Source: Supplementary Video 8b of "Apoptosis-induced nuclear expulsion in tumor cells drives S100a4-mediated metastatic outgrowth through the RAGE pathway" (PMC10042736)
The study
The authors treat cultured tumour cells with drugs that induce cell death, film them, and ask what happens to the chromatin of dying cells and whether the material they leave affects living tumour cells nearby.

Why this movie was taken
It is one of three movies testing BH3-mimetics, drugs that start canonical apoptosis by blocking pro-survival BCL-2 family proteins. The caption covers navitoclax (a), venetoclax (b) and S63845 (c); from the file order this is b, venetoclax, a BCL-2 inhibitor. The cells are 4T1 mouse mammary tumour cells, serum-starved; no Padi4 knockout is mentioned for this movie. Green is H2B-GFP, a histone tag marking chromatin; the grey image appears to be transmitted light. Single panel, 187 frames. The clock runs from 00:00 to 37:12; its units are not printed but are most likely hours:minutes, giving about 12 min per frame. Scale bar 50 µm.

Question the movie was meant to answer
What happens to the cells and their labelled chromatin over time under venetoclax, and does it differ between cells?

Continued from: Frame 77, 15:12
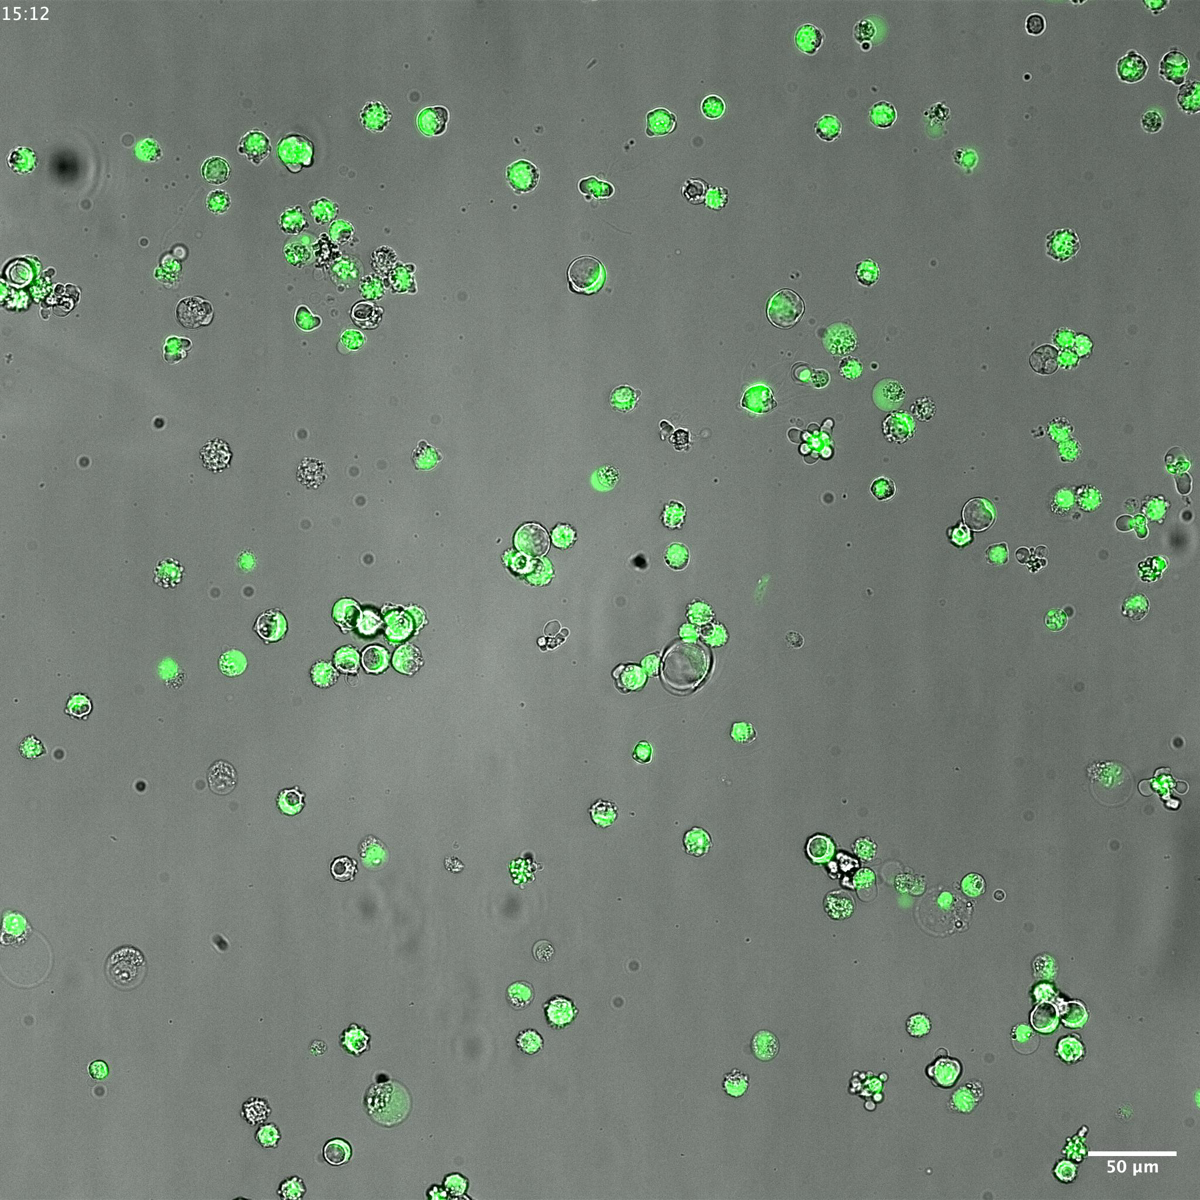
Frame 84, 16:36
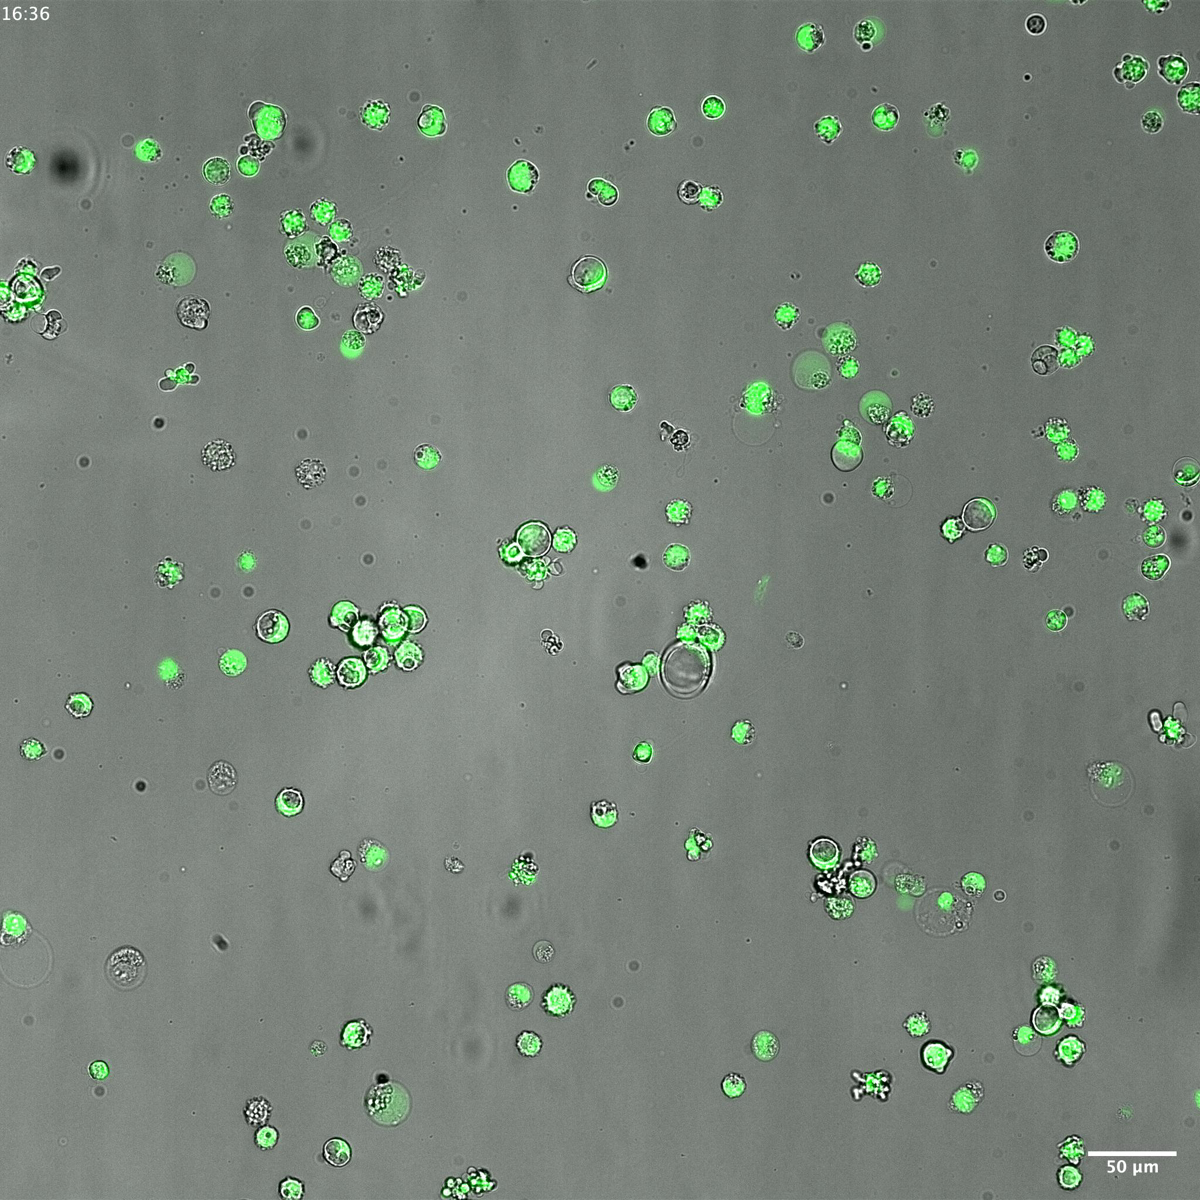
Chromatin now loses confinement in several more cells, and it does so abruptly. In the upper-left group, a budded cell becomes a pale sphere about 20 µm wide filled with diffuse H2B-GFP beside a granular remnant by 15:24, and the small compact cell below it pushes out a similar labelled balloon at the same time. That compact cell had budded until about 10:00 and then stayed smooth for some five hours, repeating the order of budding, rounding and release. Two other cells in the group finish becoming pale spheres of diffuse H2B-GFP by 15:36. Water entry has probably lifted the plasma membrane, while nuclear failure lets tagged histone or decondensed chromatin fill the space; the label cannot show whether DNA is included. A small lobed cell right of and above centre does the same by 15:48, whereas the bright cell to its left gains a nearly unlabelled balloon, so swelling does not require chromatin escape.

Contractile death continues: a cell near the upper left splits by 16:12 into unlabelled granular bodies and a compact H2B-GFP sphere, and another at the lower edge becomes a string of buds. A lobed cell at the right edge still rounds up and vacuolates.

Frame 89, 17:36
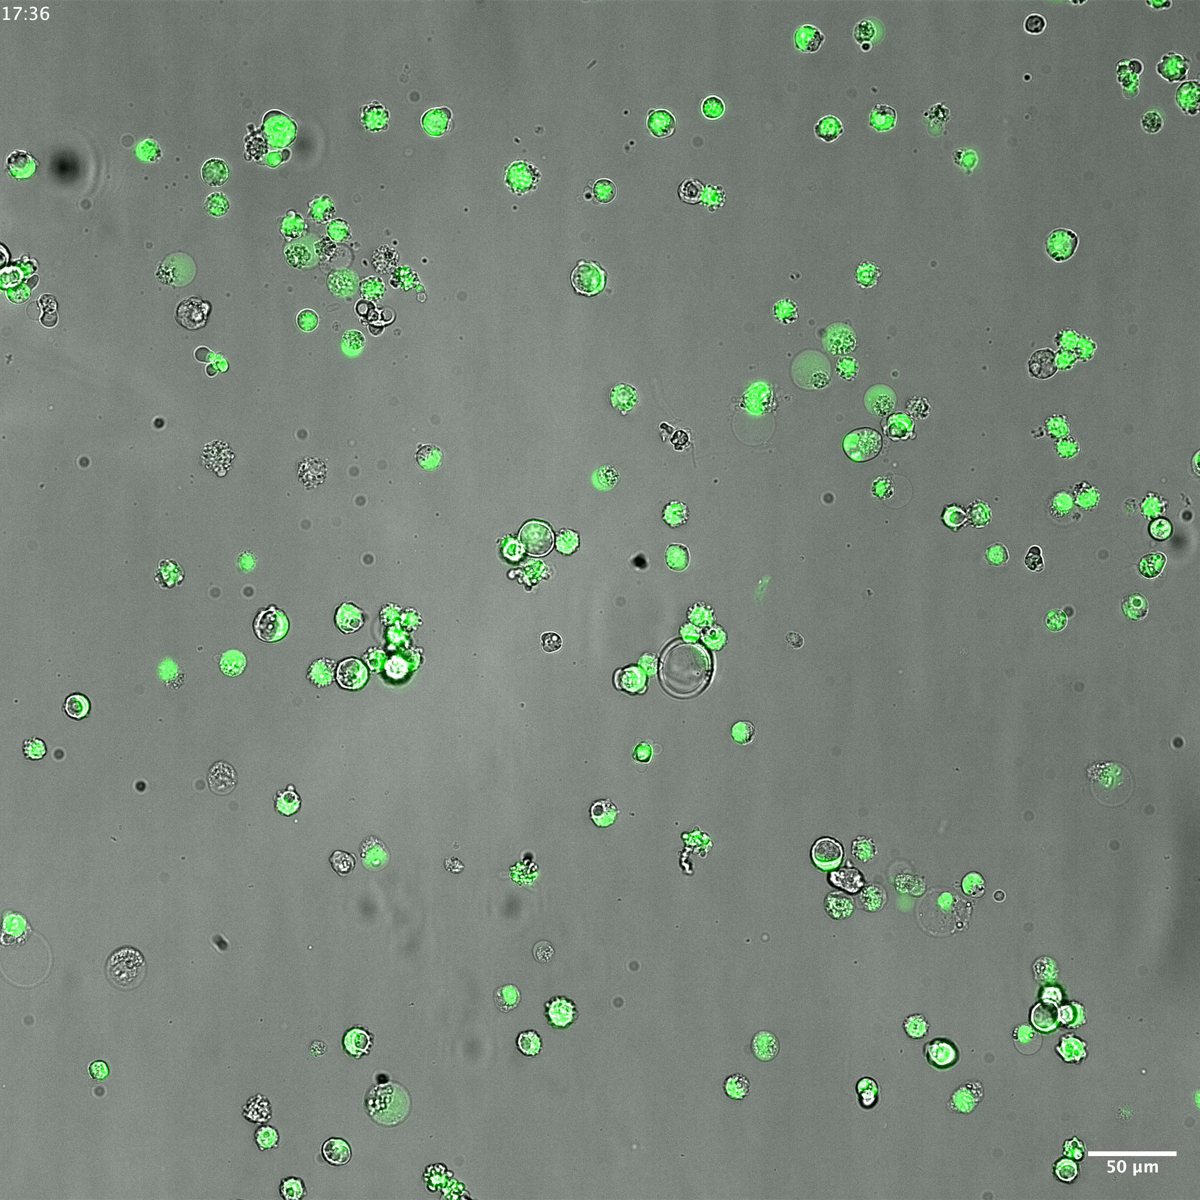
Budded cells now pull themselves together, which in this culture has usually come before lysis. A multi-budded, rosette-like cell near the lower right draws its buds in within about half an hour, becoming a compact two-part body with concentrated H2B-GFP by 17:12. In the lower-right cluster, an H2B-GFP-negative budded cell also rounds into a granular oval by 17:36, and an upper-left lobed cell becomes a smooth ball by 17:00. The buds must have stayed joined to the cell, so membrane could be retracted or reabsorbed. Loss of contraction as ATP runs down would let a cell relax into this shape; so would true recovery, but earlier cells that rounded after lobing, in the corner, above centre and in the upper-left group, later lost membrane integrity.

In the upper-left group, an unlabelled cell that had been lobed since about 14:00 swells into a pale ghost by about 17:24, consistent with membrane failure, and a neighbour without H2B-GFP breaks into lobes from about 17:00.

Vacuolated cells in the cluster left of centre and right of centre lose their vacuoles and turn knobbly. The spheres filled with diffuse H2B-GFP largely persist, so their boundaries slow escape of the labelled material.

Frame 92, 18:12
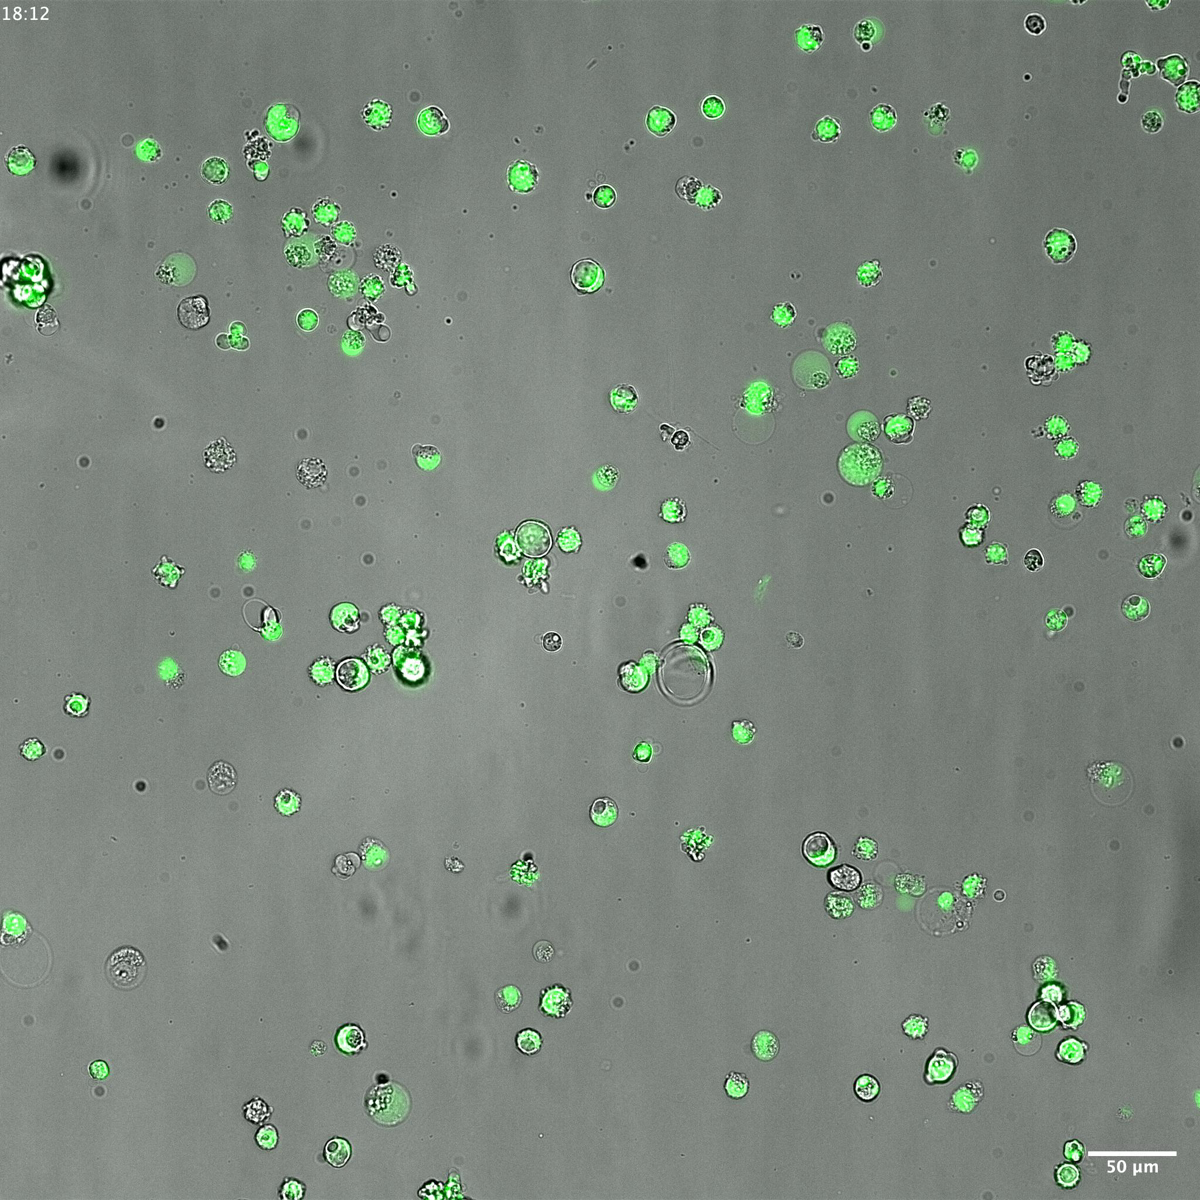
Swelling now takes two different forms. The vacuolated cell left of the left-centre cluster turns irregular from about 17:48, and by 18:12 it is a thin, clear shell beside a small, concentrated H2B-GFP mass, so its vacuole or a giant bleb has probably ballooned while the nucleus condensed. The large cell right of and above centre, a multi-budded rosette at 15:12 that had drawn into an oval by 17:36, instead swells abruptly by 18:00 into a pale, granular sphere with H2B-GFP throughout. Its chromatin or histone has probably lost nuclear confinement without leaving the swollen cell. Budding, rounding and lysis again follow in order, here within about three hours.

In the upper-right corner, a budded cell extends a beaded string by 18:12, resembling the beaded protrusions that shed apoptotic bodies in other dying cells; no bead visibly detaches. An H2B-GFP-negative cell in the right-hand cluster also breaks into lobes.

Elsewhere, a bud chain below centre is drawn into a compact rosette, and the two-part cell near the lower right becomes a smooth oval by 18:12. Given how the large cell ended, these compactions cannot be taken as recovery.

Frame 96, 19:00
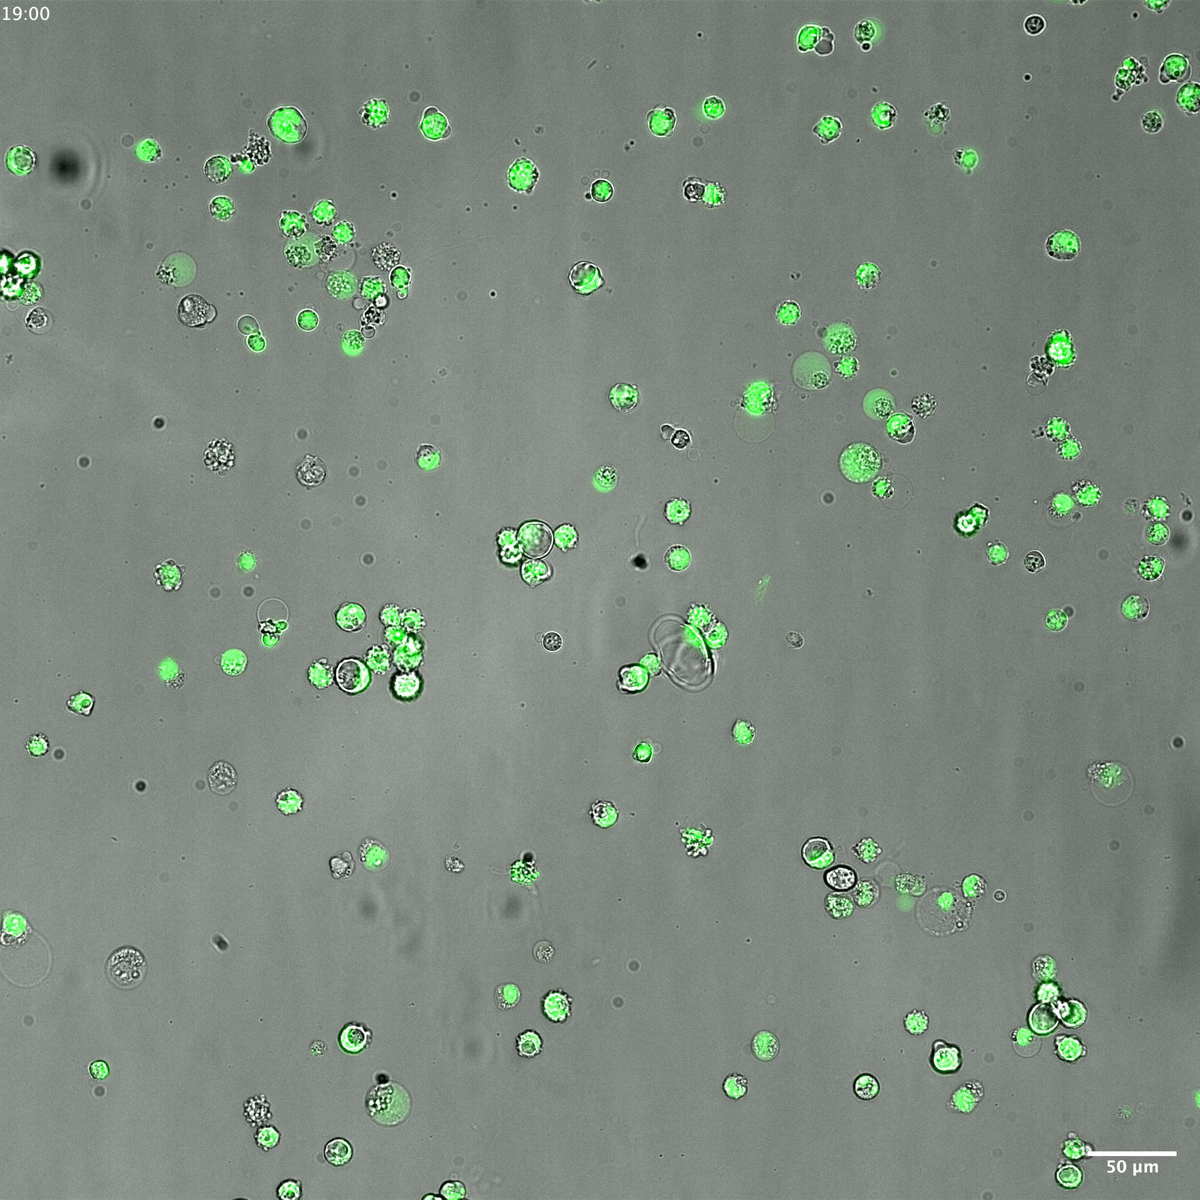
Ballooning and contractile breakup now occur in the same cell. The cell left of the left-centre cluster keeps its clear shell, but from 18:24 the body beside it repeatedly changes shape, and by 19:00 it forms several small bodies carrying H2B-GFP. The shell is probably a large membrane bleb, because a cell that reshapes this way may still have ATP and working actomyosin.

A cell near the top also pushes out unlabelled buds by 19:00, while its H2B-GFP stays in one body. In the upper-left group, a three-lobed cell becomes two-lobed, with H2B-GFP mainly in one lobe.

Chromatin material also escapes without a swollen cell: near the top, a small, smooth, compact cell suddenly gains a diffuse H2B-GFP crescent outside its edge at 18:36, and this is clear by 19:00. Its total signal does not drop, as expected if label spreads out of the condensed body before dispersing.

Other shapes change back: the upper-right beaded string draws into a compact cluster, the budded cell in the central group becomes smoother, and a vacuolated cell below centre turns knobbly. The large central balloon is distorted at 19:00; it had rounded up after an earlier distortion, so this need not be rupture. Spheres filled with diffuse H2B-GFP persist.

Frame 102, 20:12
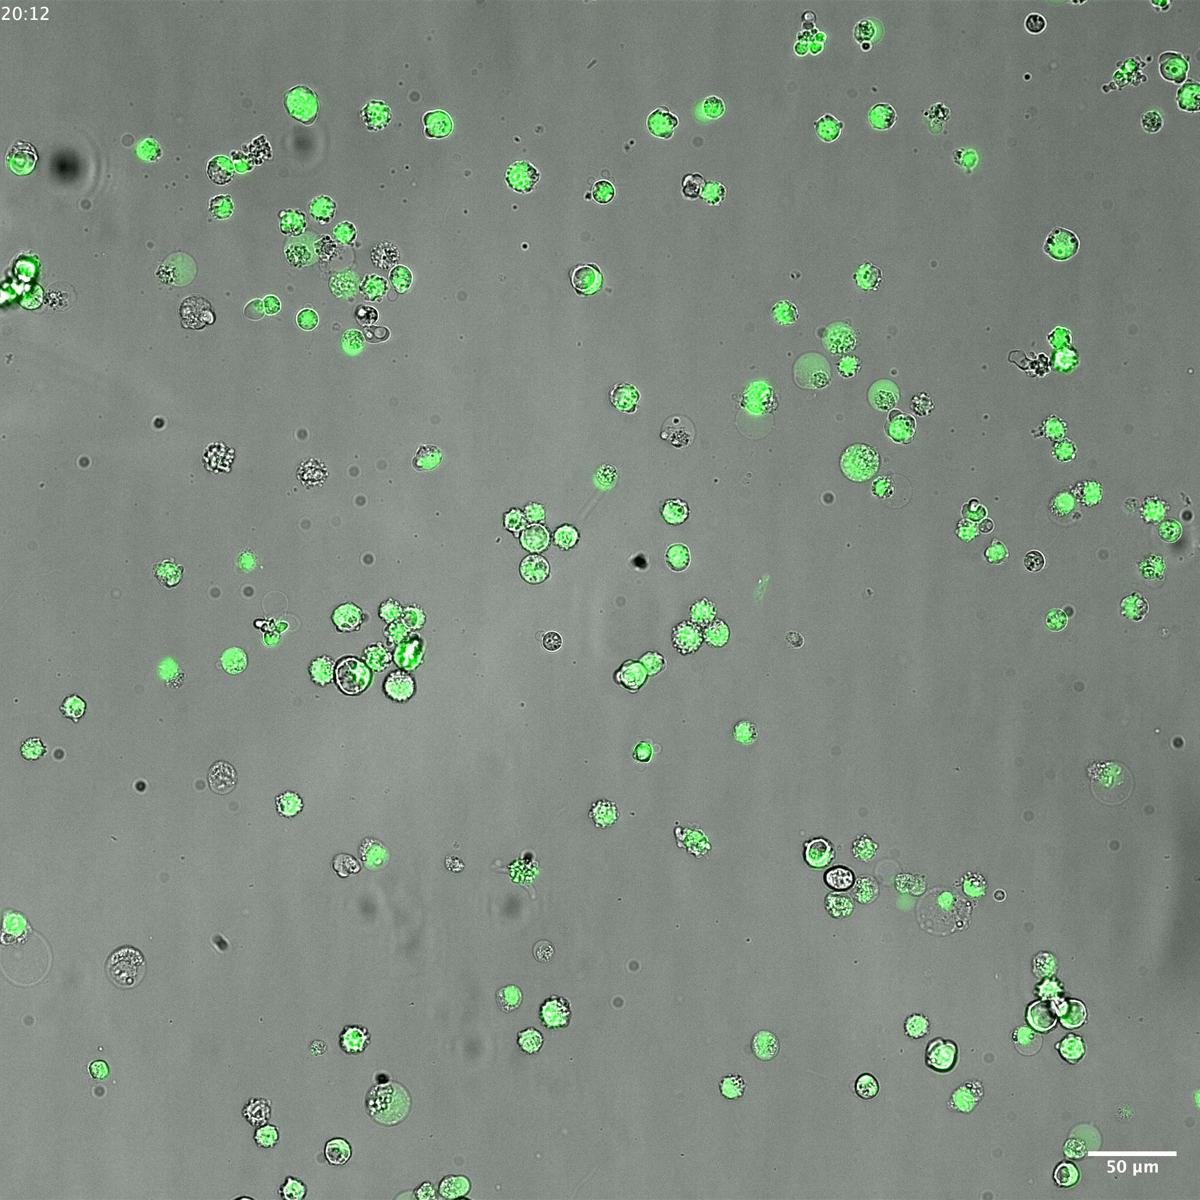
A greatly swollen compartment can collapse without visibly releasing chromatin. The large central balloon, distorted at 19:00, is gone by 19:12, and a compact, knobbly cell with concentrated H2B-GFP occupies its place. Its vacuole or giant bleb probably burst or emptied while the cell body survived; viability is not reported. A vacuolated cell in the cluster to its upper left, and one near the lower edge, also become knobbly, fitting the same reversible vacuolation at smaller scale.

Other cells lose compartment integrity. At the lower right edge, a small budded cell sprouts two balloons of diffuse H2B-GFP in the single interval before 19:12, and one remains, about 20 µm wide, through 20:12. Nuclear contents have evidently spread into blebs that already existed or swelled at that moment. Above centre, an H2B-GFP-negative lobed cell becomes a pale ghost. The clear shell left of the left-centre cluster fades, perhaps by leaking, while its attached body stays lobed.

Near the top, the cell with unlabelled buds now carries H2B-GFP in several lobes, consistent with nuclear fragmentation, although the lobes are still joined.

